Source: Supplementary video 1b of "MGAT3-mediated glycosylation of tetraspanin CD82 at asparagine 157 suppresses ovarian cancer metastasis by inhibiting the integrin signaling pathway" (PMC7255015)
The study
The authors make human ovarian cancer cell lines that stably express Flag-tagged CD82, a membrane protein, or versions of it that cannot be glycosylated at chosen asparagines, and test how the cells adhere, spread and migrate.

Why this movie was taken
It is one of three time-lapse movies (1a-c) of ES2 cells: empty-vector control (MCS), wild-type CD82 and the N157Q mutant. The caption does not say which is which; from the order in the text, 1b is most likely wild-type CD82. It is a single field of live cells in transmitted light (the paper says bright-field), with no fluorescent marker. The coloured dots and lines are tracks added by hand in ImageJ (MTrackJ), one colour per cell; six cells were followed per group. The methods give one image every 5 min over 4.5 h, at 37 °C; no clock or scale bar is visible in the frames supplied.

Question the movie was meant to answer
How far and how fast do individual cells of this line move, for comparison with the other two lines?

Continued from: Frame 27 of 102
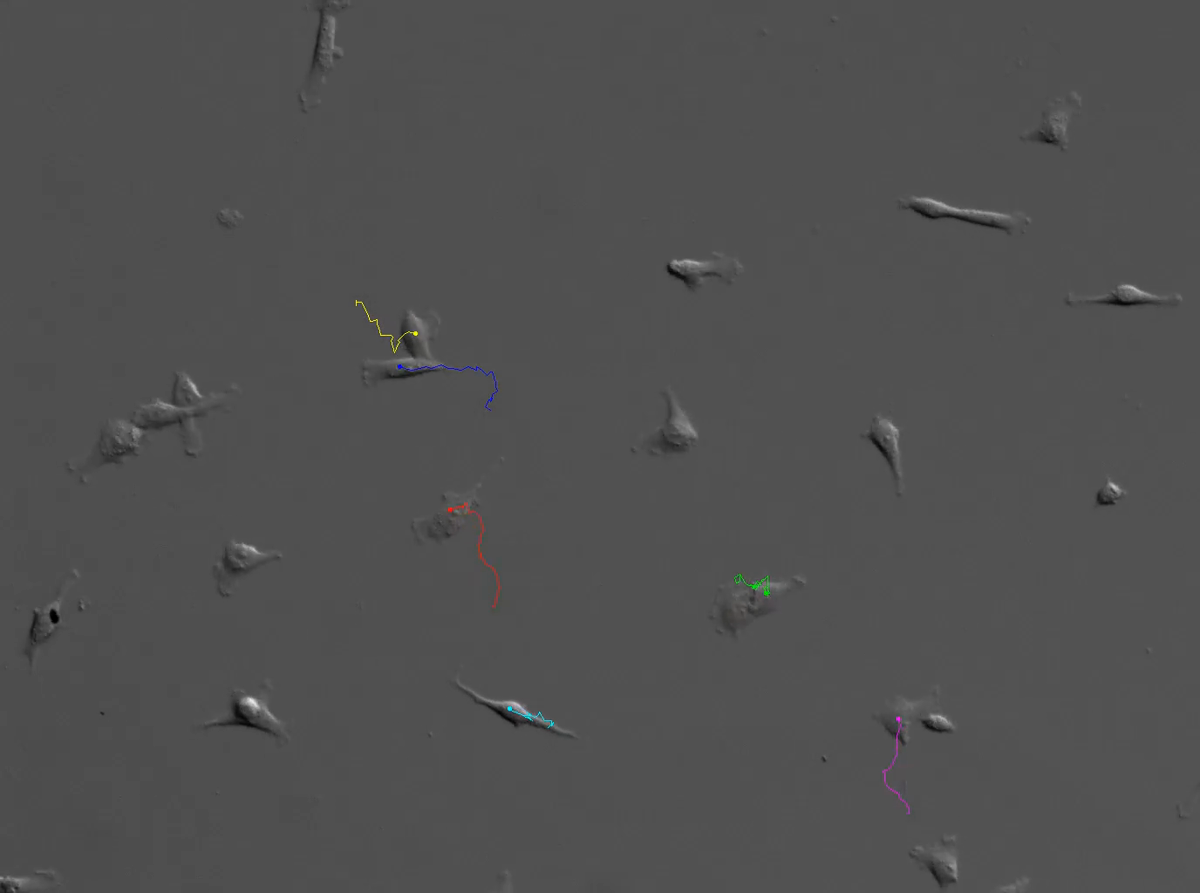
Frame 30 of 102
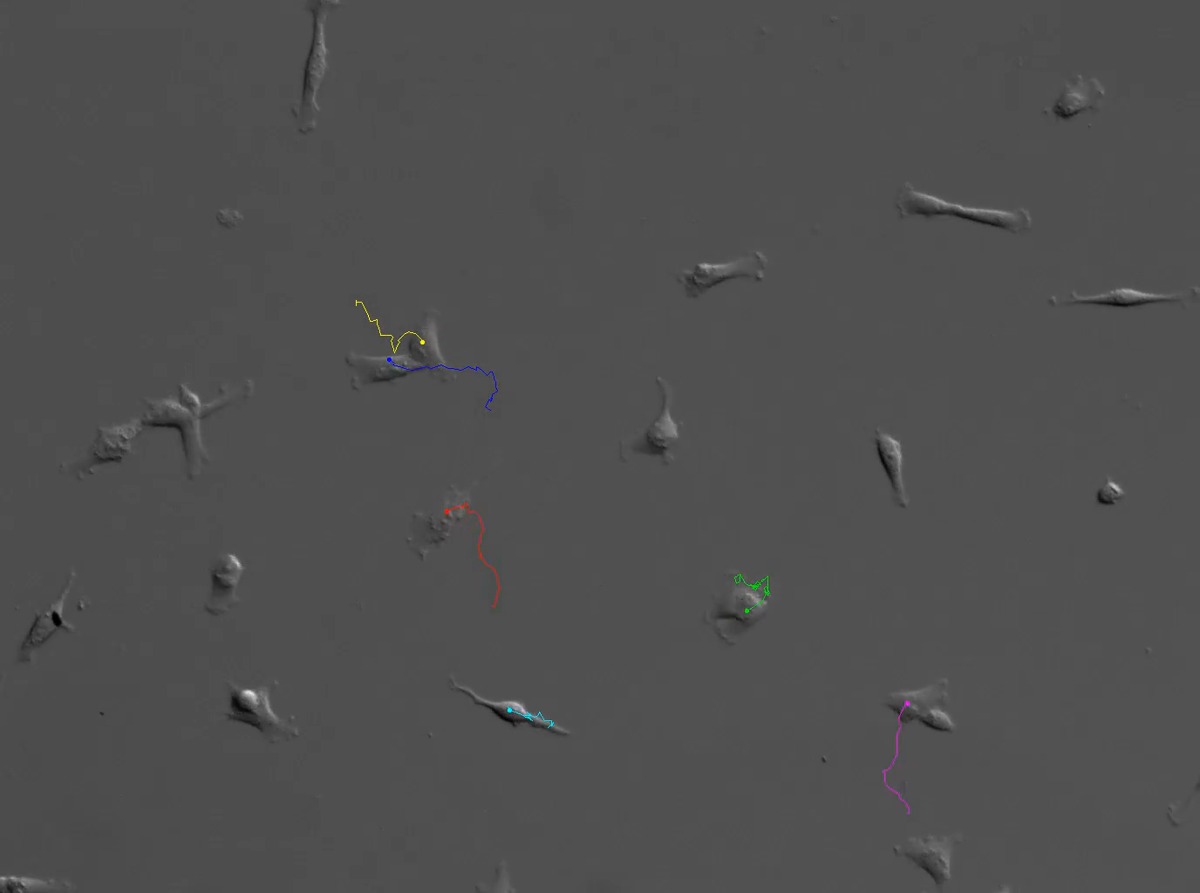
The cells release old anchors and regroup around whichever front remains. The isolated cell in the close-up loses its thin side process within one step, and its body rounds up. Its surviving lobe then lengthens, so it has turned, probably because that process's adhesions failed under myosin tension. The neighbour carrying the ball likewise loses a long arm abruptly, and the ball ends up near the retracted end. The ball could therefore be the cell's own thick body, though a passenger cell is not excluded.

The untracked bipolar cell at far right shows the opposite balance: both ends extend while its body stays put, as if equal fronts pull against each other. The daughters also remain joined, with no further separation.

In the far-left cluster, the lower process grows as the upper body shrinks to a knob, strengthening the crossing interpretation. The magenta-tracked cell advances until it meets its neighbour. The green-tracked cell withdraws an arm and becomes compact, while the red- and cyan-tracked cells barely travel.

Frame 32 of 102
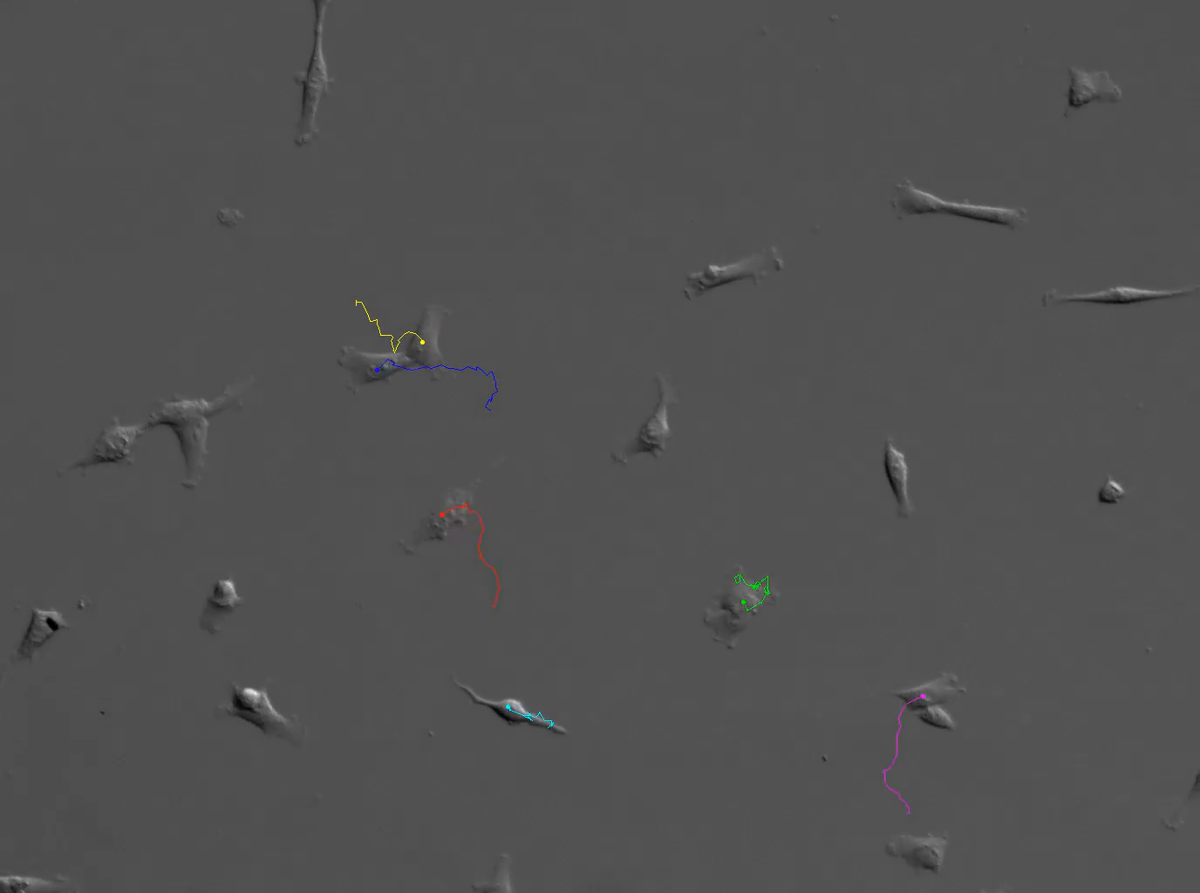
Rear and side retraction continue to dominate, but a retraction only moves a cell when an active front stays opposite. The dark-spotted cell at the far-left edge shows this: its upper process shortens, then disappears into a blunt edge by the last step, yet its opposite end hardly advances, so release alone gives compaction. By contrast, the isolated cell in the close-up shifts its round body into its surviving lobe, supporting its earlier turn. The ball-bearing cell loses its side spikes and narrows toward a single lamella, leaving the ball at the probable rear.

In the far-left cluster, the upper knob disappears while the lower process remains, consistent with completed crossing, although withdrawal of a branch is still possible.

The magenta-tracked cell turns and slides along its neighbour rather than reversing. The blue-tracked cell advances again; the yellow-tracked cell stays put, and the red- and green-tracked cells barely travel. At upper right, the freed upper cell respreads with its broad edge away from its former partner.

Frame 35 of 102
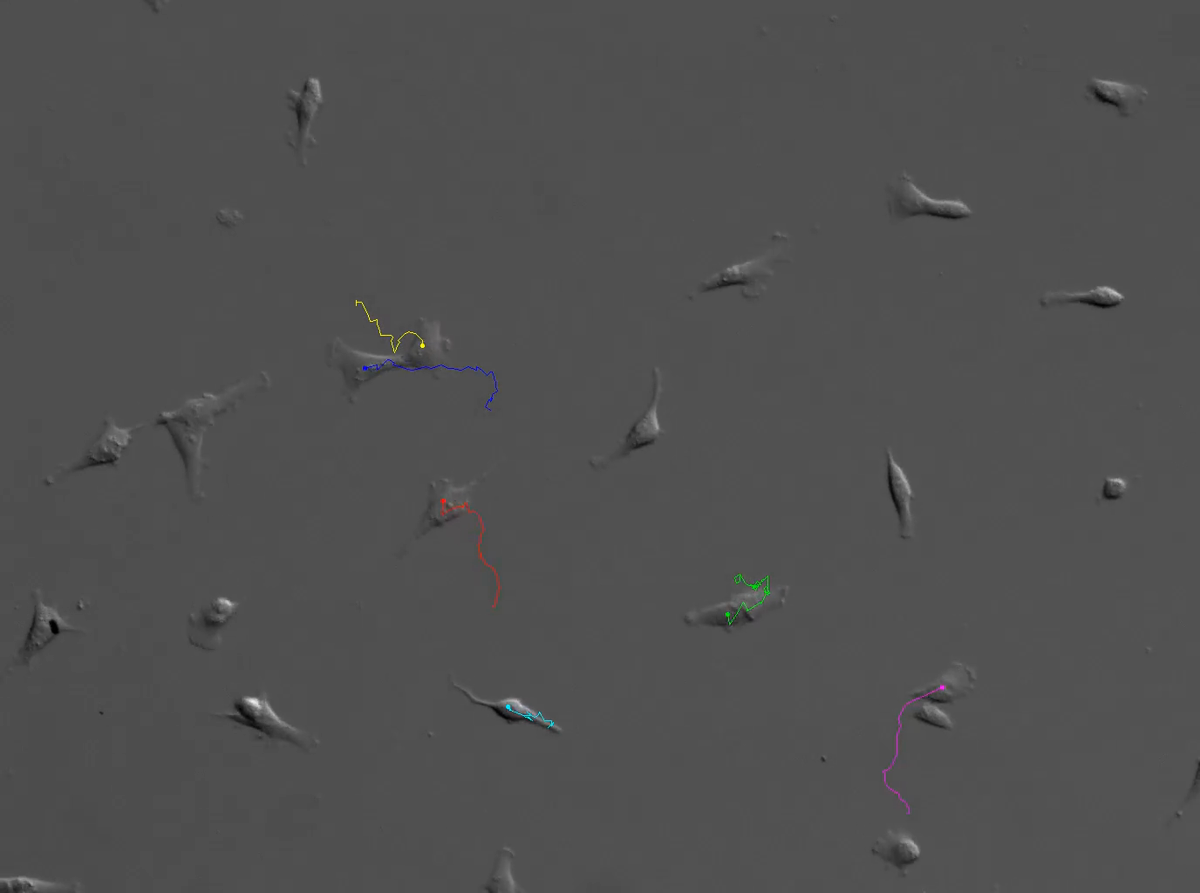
Two stretched cells lose one of their competing ends, probably because adhesions there fail under myosin tension. The bipolar cell at far right holds both ends, then drops its outer one within a single step, its body recoiling toward the remaining process; this supports the balanced-pull reading. The long cell near the top releases its upper process in the same step, and its body shifts toward its lower end.

The daughters' dumbbell instead shortens gradually toward the fan-shaped end, with no visible split. It now resembles one polarised cell, so my claim that both daughters are still joined there is uncertain.

In the far-left cluster, the rough-surfaced cell and its neighbour extend arms in opposite directions, thinning their link to a thread that still holds. The dark-spotted cell grows new processes from the edge it had retracted, so its compaction was temporary. The green-tracked cell elongates and finally gains ground before slipping back slightly; the magenta-tracked cell keeps advancing past its neighbour, while the cyan-tracked cell stays put.

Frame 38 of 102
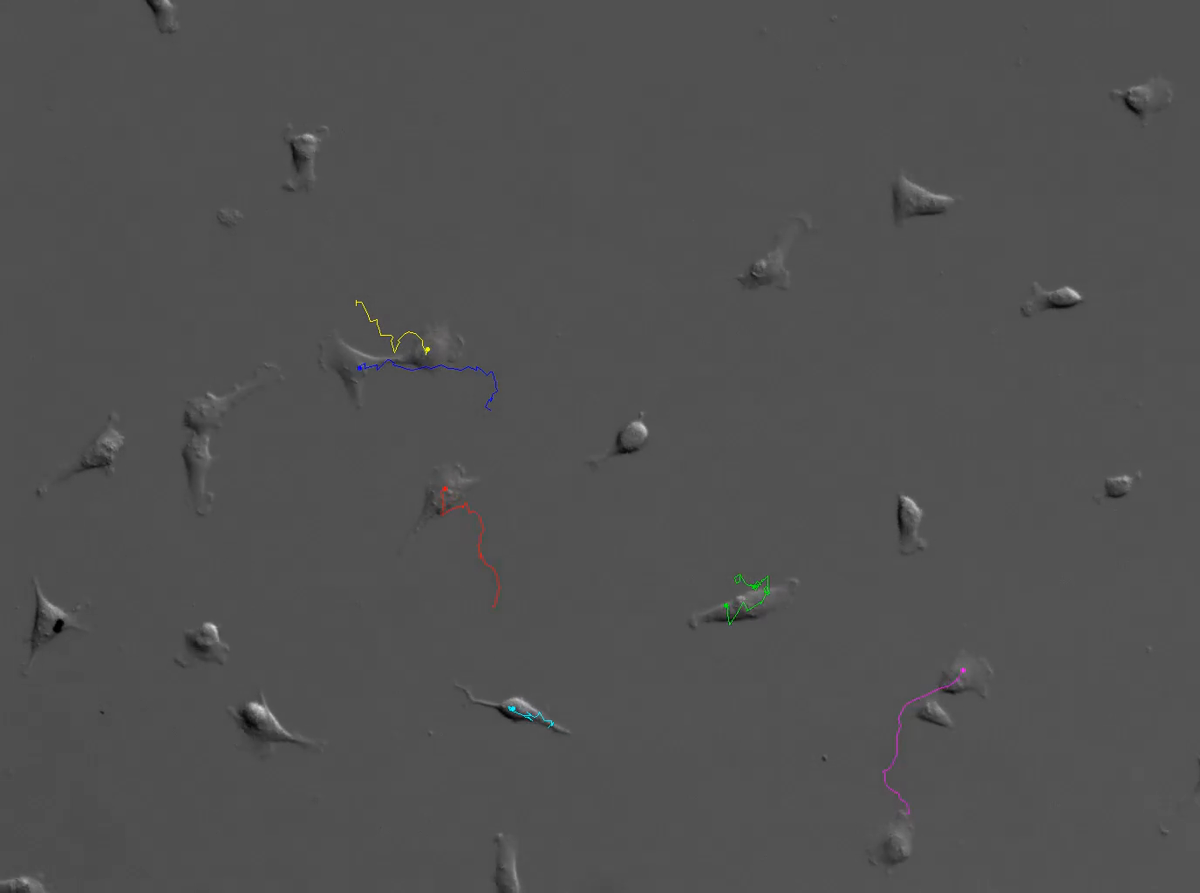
The far-left cluster now comes apart. The thread to the rough-surfaced cell gives way partway through, and a crease then deepens into a narrow waist between the upper arm-bearing cell and the lower process. That process now has its own body and blunt front, which strongly favours the crossing cell proposed earlier over a side branch, although the two parts still touch.

Elsewhere, release still sets the timing of movement. The long cell near the centre holds its upper process until the last step, then recoils into a nearly round body beside its remaining process, probably through myosin contraction as the adhesions fail. The top cell balls up first, then elongates away from its old upper end, so contraction can reset polarity. The recoiled cell at far right advances toward its surviving process, and a brief opposite protrusion fails to take hold.

The presumed daughter pair shortens into one triangular cell, further weakening my joined-pair reading. The magenta-tracked cell moves clear of its neighbour; the blue-, cyan- and green-tracked cells barely travel.

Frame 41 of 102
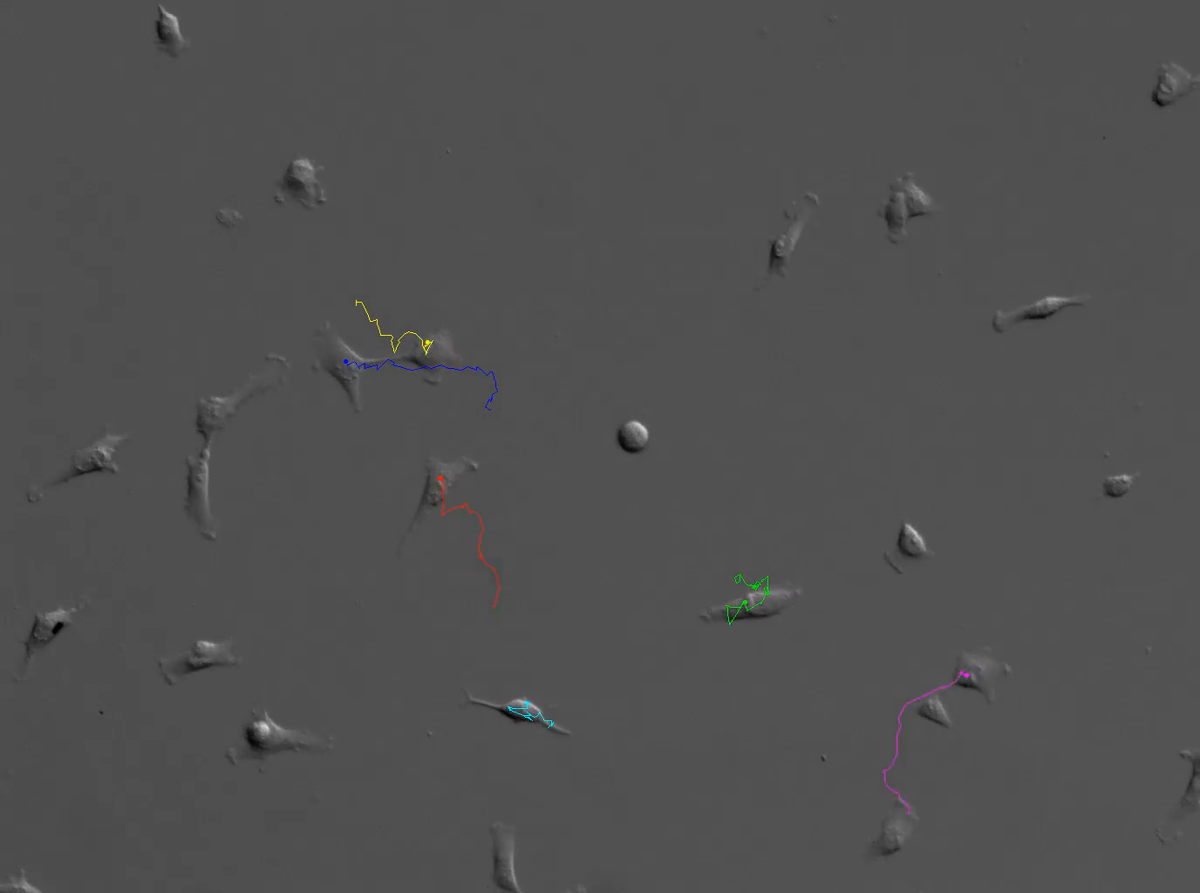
The long cell near the centre withdraws its last process in the first step and becomes a smooth sphere that stays round, so its earlier recoil may have been the start of mitotic rounding. Focal adhesions are dismantled and cortical tension rises as cells enter mitosis in other systems; plain detachment remains possible until it divides or respreads.

At upper right, the triangular cell buckles abruptly into two adjoining bodies separated by a deep crease, which revives the daughter-pair reading I had weakened, although a folded single cell is not excluded.

The far-right cell regrows an opposite process within one step and then stretches back into a thin bipolar shape, so losing one end had not fixed its polarity. In the far-left cluster, the waist thins to a narrow neck as the lower cell lengthens away. The top cell releases its upper points and shifts toward its ruffled lower front.

The magenta-tracked cell stalls; the cyan-, green- and yellow-tracked cells mostly shuffle in place.

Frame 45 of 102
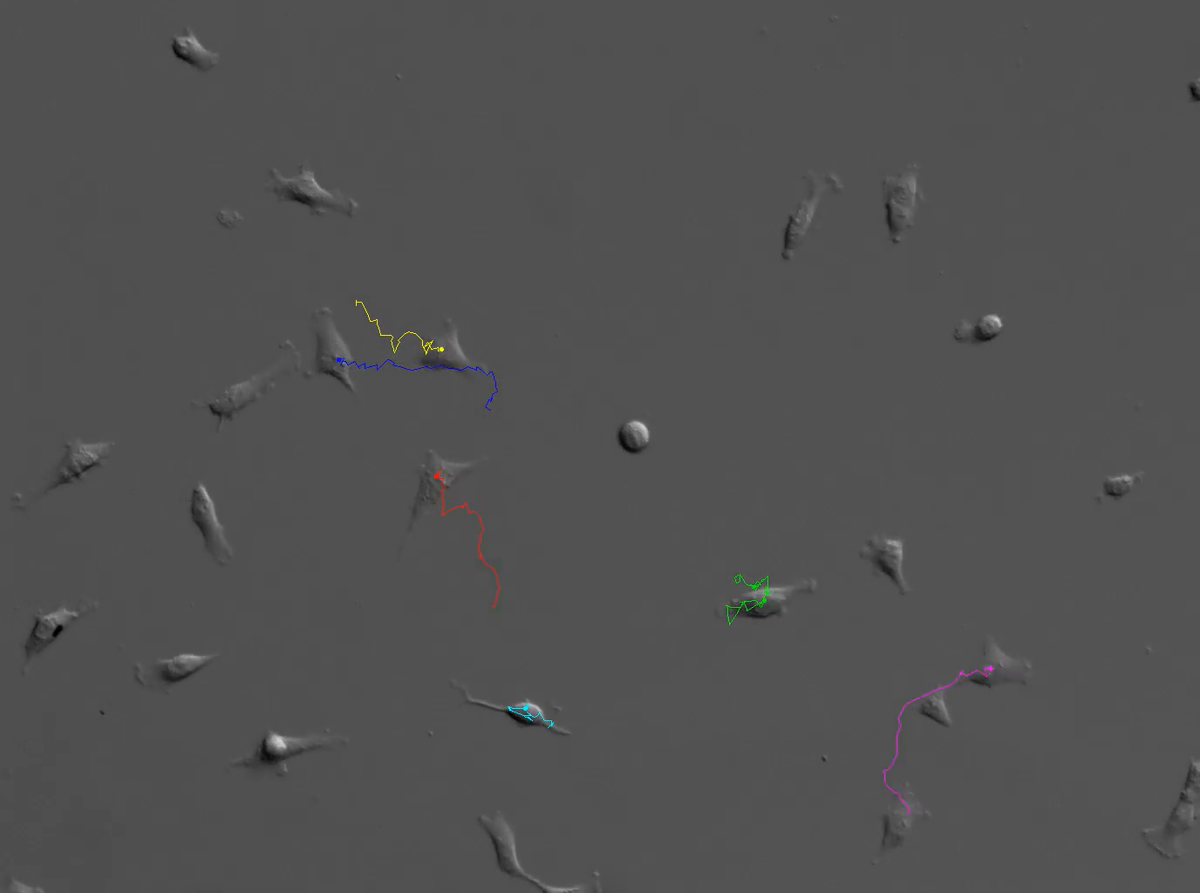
The far-left cluster finally separates: its neck thins to a thread and breaks midway through the interval. The upper cell draws its freed end into a blunt edge while keeping its long arm, and the lower cell recoils into a spindle and shifts away. Two independent bodies make the crossing-cell reading much stronger than a side branch.

Release does not guarantee travel. The blue-tracked cell loses its link toward the yellow-tracked cell in the first step, then narrows across its former route and barely moves, probably because it lacks a dominant front there. The magenta-tracked cell regains ground behind a broadening front.

The far-right bipolar cell draws in both ends and becomes nearly spherical with a small lobe beside it; mitotic rounding or collapse of its adhesions are both possible. The central sphere remains undivided, with a faint band that might be a metaphase plate. At upper right, the crease persists for most of the interval as the two bodies slide into line, and only in the last step does it fade into one elongated, uneven body. Neither a folded single cell nor overlapping daughters can be excluded.

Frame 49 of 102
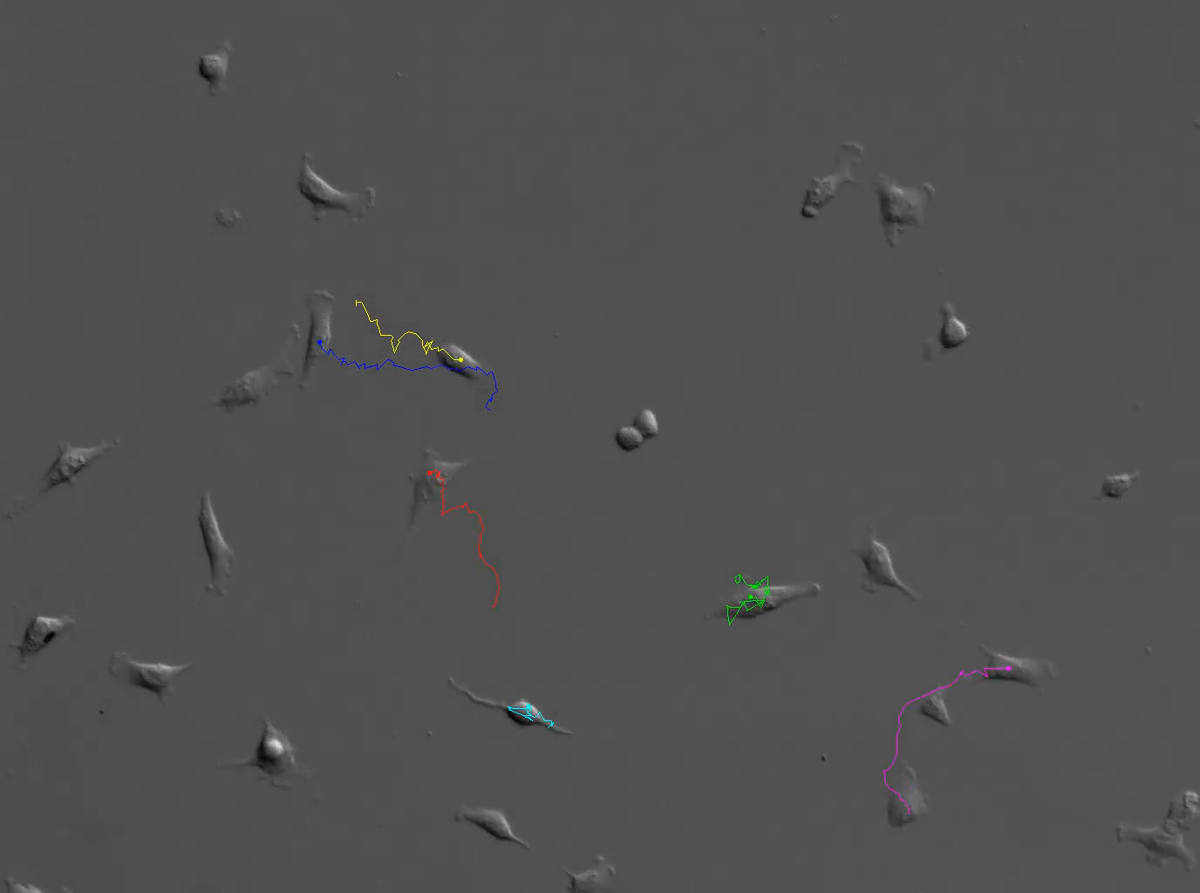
The central sphere divides, so its rounding was mitotic and the faint band was probably a metaphase plate. A cleft cuts across it in the first step, as expected of a contractile actomyosin ring, and by the next there are two angular bodies of similar size. The daughters then swing and round up against each other rather than crawling apart; a midbody bridge may still tether them, but none is resolved.

The other rounded cell, at upper right, does not divide. Its body shifts toward its small lobe, then that lobe fades as a new protrusion grows from the upper side. This favours adhesion collapse followed by repolarisation over mitosis.

Near the bottom edge, a long cell loses its stretched link to a neighbour and recoils into a short, tailed body. The ball-bearing cell drops its long arm and becomes compact. The yellow-tracked cell gathers its broad lamella into a narrow body and moves forward, and the magenta- and blue-tracked cells gain modestly. The red-, cyan- and green-tracked cells make little net progress.

